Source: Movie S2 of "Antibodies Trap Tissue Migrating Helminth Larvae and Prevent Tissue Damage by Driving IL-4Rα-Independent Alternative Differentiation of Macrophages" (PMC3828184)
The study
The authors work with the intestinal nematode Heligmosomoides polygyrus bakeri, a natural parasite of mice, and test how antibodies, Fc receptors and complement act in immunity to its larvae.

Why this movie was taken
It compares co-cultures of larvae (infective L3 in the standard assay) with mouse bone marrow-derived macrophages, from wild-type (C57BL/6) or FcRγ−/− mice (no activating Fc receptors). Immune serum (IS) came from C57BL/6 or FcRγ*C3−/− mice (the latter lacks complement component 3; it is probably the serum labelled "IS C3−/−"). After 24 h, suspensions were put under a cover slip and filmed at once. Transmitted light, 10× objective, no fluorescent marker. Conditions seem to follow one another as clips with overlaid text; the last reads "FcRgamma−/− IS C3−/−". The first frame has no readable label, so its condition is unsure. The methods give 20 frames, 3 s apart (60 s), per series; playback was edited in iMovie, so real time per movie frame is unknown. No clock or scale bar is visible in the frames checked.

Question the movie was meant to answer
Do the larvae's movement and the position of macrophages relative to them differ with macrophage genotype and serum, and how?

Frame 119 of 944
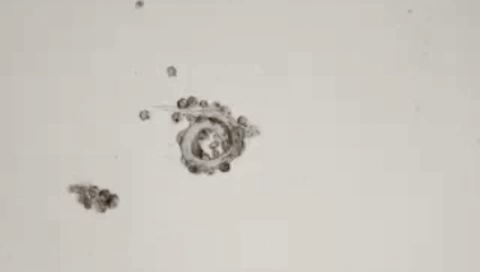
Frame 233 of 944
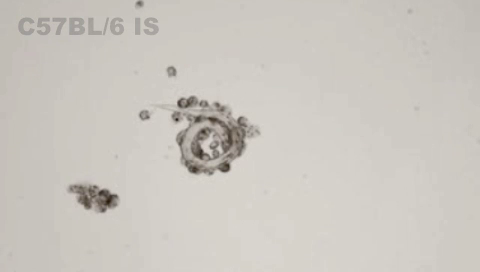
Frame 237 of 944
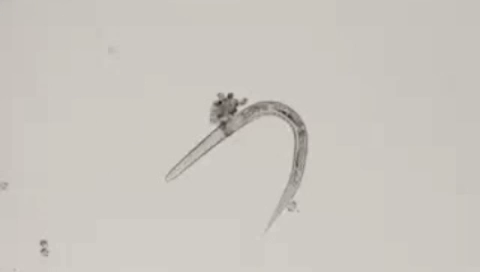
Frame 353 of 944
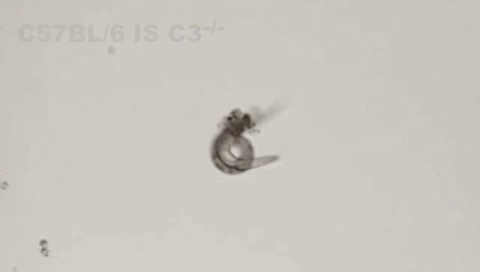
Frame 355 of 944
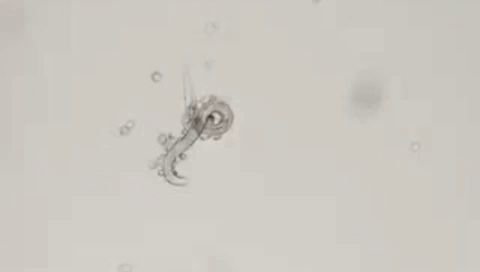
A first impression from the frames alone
Loose-sheath signs tend to go with a macrophage coat, across genotypes and sera. Frames: the rear tip of the 355-471 larva stops short of a transparent tapering envelope. The studded larva (473-589) ends in a filament, the coated coil (591-707) in a clear empty-looking taper, and the still coil (119-233) in two thin converging lines. The sparsely coated larva at 237-353 has contents close to its tip, and the bare larva at 709-825 shows no obvious envelope. The tail of the bare larva at 827-943 is also clear, so the match is imperfect. Inference: sheath state may affect macrophage binding independently of FcRγ and C3, or macrophage attack may loosen the cuticle. It could also be a confounder when larvae are sorted by condition. The notes described sheaths one larva at a time; the pattern across larvae has not been tested.

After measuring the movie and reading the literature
Loose worm sheaths do not clearly track macrophages
Six of the seven worm larvae whose tails can be judged in this film end in a clear or thread-like tail, including one bare larva, and larvae kept without immune cells show similar tails, so the film gives no good evidence that a loose sheath goes with a coat of macrophages.

The tests that would settle this are missing: sheath state before co-culture, and sheathed against exsheathed larvae with the same serum. Two of the four poorly coated larvae also never show a readable tail. What follows concerns nine larvae in one film.

Infective larvae of this group are expected to carry the old second-stage cuticle as a sheath (established knowledge; stated for a hookworm). Does a loose sheath go with a macrophage coat?

Seen: one larva of nine, D (355-471), plainly has a body ending short of a transparent cone. Coated B and G end in hollow-looking tapers, coated A and E in filaments. Sparse C is filled almost to its tip. Bare I has a taper like B and G. The reader described single tails well. The pattern is 5/5 coated against 1/2 scorable poorly coated larvae, p = 0.29; on the strict hollow criterion 3/3 against 1/2. The direction agrees with the reader; the evidence does not carry it.

Movie S6 shows larvae without macrophages. In 4 of 8 the inner body or a second contour separates from the outline, 3 are ambiguous and 1 is filled. Some separation therefore needs no macrophage attack. Against my own reading, none of these gaps is as long as D's relative to body width, so a role for the cells in D is not excluded.

A sheath is not required for binding in general: L4 larvae gain a coat in immune serum (Movie S3). Nor does binding escape both known pathways, since Fig. 4C shows almost none when FcRgamma and C3 are both missing; H and I belong to that condition.

Two contrasts remain. C versus D, under one label, favours the reader. E is studded and F naked in one field, but F's tail cannot be read. Sheath loss, differing surface antigens (known in Trichostrongylus) or chance contact are all untested.

The most novel reading is that macrophages grip the sheath and not the worm. I tested it in D over ten images: the gap from body end to sheath tip stayed at 40-45 px in nine, and the cell-to-tip distance varied from 64 to 81 px. The body hardly slides, so the idea gains no support, and I lowered its probability.

The paper's text, Figs 4-6, S1, S4, S5 and Text S1 do not score sheaths. The nearest paper opened, on Necator, proposes the sheath as an immune decoy. Nothing new is established here beyond one larva with an unusually loose sheath.

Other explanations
1. Sheath state promotes binding, independently of FcRgamma and C3: about 0.12. For: C versus D; E coated and F bare in one field, so larvae differ, though F's tail is unreadable. Against: I hollow-tailed and bare (1/2 scorable poorly coated); L4, past that sheath, also gain a coat in immune serum; adherence 'completely abolished' when both pathways are missing. Missing test: binding to sheathed versus exsheathed L3.
2. Macrophage attack loosens the sheath: about 0.08 overall, more open for D alone. For: D's gap exceeds those in S6. Against: 4/8 cell-free larvae have some separation; bare I has a hollow tail; infectivity and viability unchanged (Fig. 4F,G, S5C). Missing test: tails before and after co-culture.
3. Larvae differ in surface antigen: about 0.2 as the reason for E versus F, not exclusive. For: anti-CarLA antibodies bind only subsets of Trichostrongylus L3. Against: not shown in this worm; immune serum is polyclonal.
4. Focus or refraction makes tails look empty: likely contributes to A, B, E, G, I and some S6 tails. Excluded for D, where body end and envelope are seen together.
5. Choice of 'representative examples': plausible, untestable.

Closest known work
Nearest: PMC5720516 (Necator americanus, opened at passages). Same: L3 in a retained L2 sheath; the sheath is proposed to divert immunity. Differs: other worm, surface chemistry, no macrophage binding in the passages read.
PMC3828184 (source, opened): same assay; reports serum-, FcRgamma- and C3-dependent adherence; no sheath scoring.
PMC2742895 (Trichostrongylus CarLA, opened at passages): individual L3 differ in surface antigen; antibodies, not cells; other species.
PMC10109486, PMC4401400, PMC5708605 (H. polygyrus, opened and searched): no match for sheath.
No paper scoring sheath state against macrophage coat turned up (open papers, titles and abstracts only). What is left as new: nothing established; one larva with a large sheath gap and attached cells.

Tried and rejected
Frames as independent samples: rejected, about 20 distinct images per clip. Scoring F and H: rejected, tails unreadable. Profile as automatic sheath score: rejected, because focus and refraction also give dark edges and a pale core; B beyond about 24 px is crossed by cells and ignored. S4 as a test: rejected, no bare larvae. Sheath in A and E from filaments: left open. Body sliding in D: first suggested by two images, not upheld over ten. '4 of 4' in S6: corrected to 4 of 8 after all larvae were looked at.

